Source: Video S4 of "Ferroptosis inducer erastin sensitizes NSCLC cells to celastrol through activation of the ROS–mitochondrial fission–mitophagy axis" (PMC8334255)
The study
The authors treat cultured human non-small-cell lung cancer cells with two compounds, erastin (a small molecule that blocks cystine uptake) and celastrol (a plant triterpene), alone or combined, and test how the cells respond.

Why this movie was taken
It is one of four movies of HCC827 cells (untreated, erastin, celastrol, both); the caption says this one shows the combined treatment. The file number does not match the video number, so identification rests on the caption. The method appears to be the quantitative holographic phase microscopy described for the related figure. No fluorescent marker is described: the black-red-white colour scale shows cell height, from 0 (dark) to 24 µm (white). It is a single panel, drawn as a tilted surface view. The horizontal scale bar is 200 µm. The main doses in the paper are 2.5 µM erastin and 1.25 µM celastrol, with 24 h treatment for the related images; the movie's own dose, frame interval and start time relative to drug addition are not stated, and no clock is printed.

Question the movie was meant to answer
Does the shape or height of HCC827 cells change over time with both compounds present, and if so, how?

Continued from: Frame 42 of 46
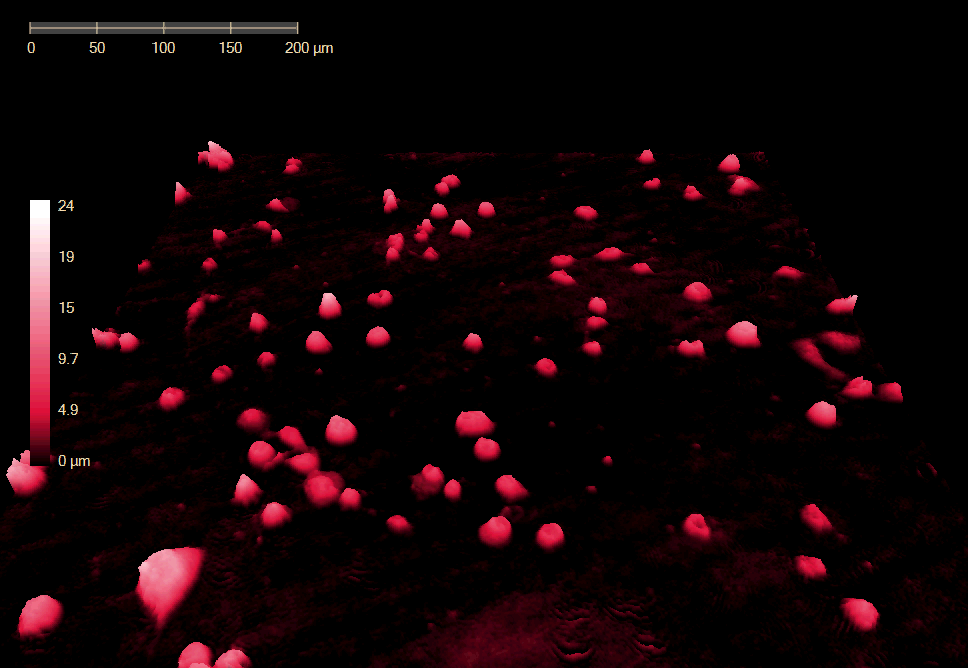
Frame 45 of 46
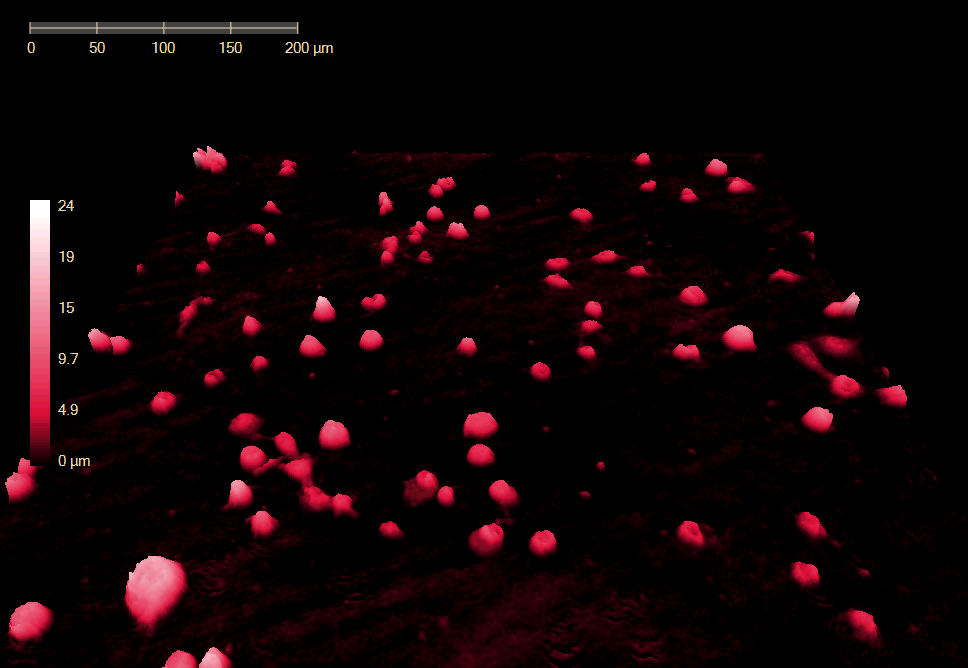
The injury route continues cell by cell. The front-group cell with the broad, dim skirt loses it between frames 42 and 43, along with about half its summed phase signal, and then dwindles to a small, ragged mound; a blister that held for several frames ended in abrupt loss, probably as weakened membrane failed and dry mass escaped. The round cell at the right front corner, which had flattened and then rounded up again, now fails too: its edge turns ragged at frame 43, its signal drops sharply at frame 44, and by frame 45 it is a low, tapered remnant. So having been able to spread earlier did not protect it. A previously firm neighbour near the front centre gains a broad, dim side lobe by frame 45, while another cell's older side blister still persists, so the waiting time before collapse varies widely.

The large front-edge cell withdraws its remaining margin and becomes a tall oval with only a short tail, consistent with adhesion loss under cortical tension but not yet rupture. Many compact cells keep their height, thin processes still link part of the front group, and the elongated cell near the right edge stays extended. None of the collapsed cells recovers here; shape alone cannot separate ferroptosis from late apoptosis.

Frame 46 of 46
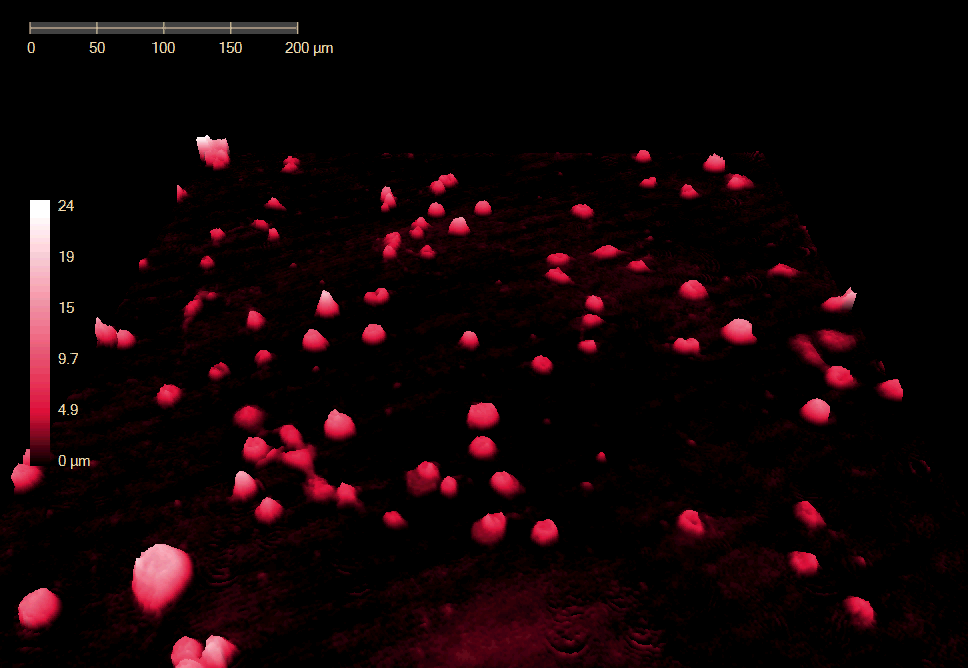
The cells end the movie in a mixed state, with little new change in this last interval: no further collapse is clear, and the whole field shifts together, so this is not migration. The blistered front-centre cell keeps its dim side lobe, as does the older blistered cell behind it, so neither lobe was a one-frame flicker. The large front-edge cell stays tall with its short tail, and thin processes still join part of the front group. The faint patch at the front is phase background rather than spreading cells.

Over the movie, HCC827 cells first lose spread area and become compact, often taller. A growing subset then blisters or drops abruptly to a low remnant. Adhesion and cortical failure, followed by membrane damage and lost dry mass, would explain this, probably under thiol and oxidative stress. Many cells remain firm mounds, whose viability height cannot establish. This movie alone cannot identify the death pathway or show that both drugs are needed.

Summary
HCC827 cells stay flat by balancing integrin adhesion, actin protrusion and cortical tension; height here is optical phase, so loss of cell contents also lowers it. No clock or frame interval is given, so times are frame numbers.

At frame 1 most cells are spread, triangular or spindle-shaped, and one tall dome divides by frame 4. Between frames 4 and 14 cells across the field withdraw their margins and become compact, some still held by thin processes. Typical peak height rises from about 6 µm at frame 1 to 9 µm around frame 22, as expected if adhesions release under cortical tension. Surface blebbing begins at frames 9–10 in one cell and frame 17 in another. From frame 22 cells collapse one by one, often after forming dim blisters. In fifteen cells followed individually, the phase signal summed over the cell, which follows dry mass, fell by roughly 40–60%, mostly within one frame, and did not return. In other cancer cells such a steep drop marks membrane rupture or fragmentation (PMC6994697). A few cells respread instead: one at the front corner flattened from frame 19 without losing signal, rounded up again at frame 33, and collapsed only at frame 44. At frame 46 many cells remain firm mounds and a few are flat or elongated. Thiol and oxidative stress is a plausible cause, but is not observed here.

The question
Yes: with both compounds reportedly present, shape and height change. Most cells round up and grow taller, then a growing subset blisters or drops to low remnants, so typical height falls back to about 8 µm by the end. These heights are approximate, because the tilted view hides the far side of tall cells and phase mixes thickness with density.

The companion movies support a combined effect. Untreated, erastin-only and celastrol-only cells stay mostly flat, with typical peaks around 3–5 µm, and fill in; in the same counted region, numbers rise from about 38 to 99 untreated and 56 to 106 with erastin, but stay near 60 with both drugs. A few cells bleb or fragment with celastrol alone. One field per condition, with unknown doses and timing, cannot establish synergy, and none of the movies identifies the death pathway.

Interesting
1. Some compact cells have a dented centre, like a ring (several in frame 36, one persisting at frame 46). At least two are remnants that had already lost signal, so a collapsed top is likely in those; a dilute vacuole is also possible, since celastrol causes vacuolation in breast and colon cancer cells (PMC4196165). Confidence is low, because phase errors can look similar. Test with confocal membrane, ER and nuclear dyes.

2. Blebbing had different outcomes, even in one cell. The mid-field cell's lobes at frame 17 retracted without loss, but it lost half its signal over frames 22–25. Broad blisters kept most of the signal until they vanished, then about half went at once. Cortical repair may fail beyond some threshold, with the blister membrane the last barrier. Confidence is moderate about the sequence, low about the cause. Test with live F-actin, membrane-permeability and lipid-peroxidation reporters, adding ferrostatin-1 or a caspase inhibitor.

3. Cells failed at very different times; one large front-edge cell repositioned its margins until about frame 41 and stayed tall to the end, and two right-edge cells remained spread. Glutathione reserve, cell-cycle stage or DNA content may set resistance. Confidence is high about the staggering, low about the reason. Test by tracking cells with glutathione and FUCCI reporters, then measuring DNA content.

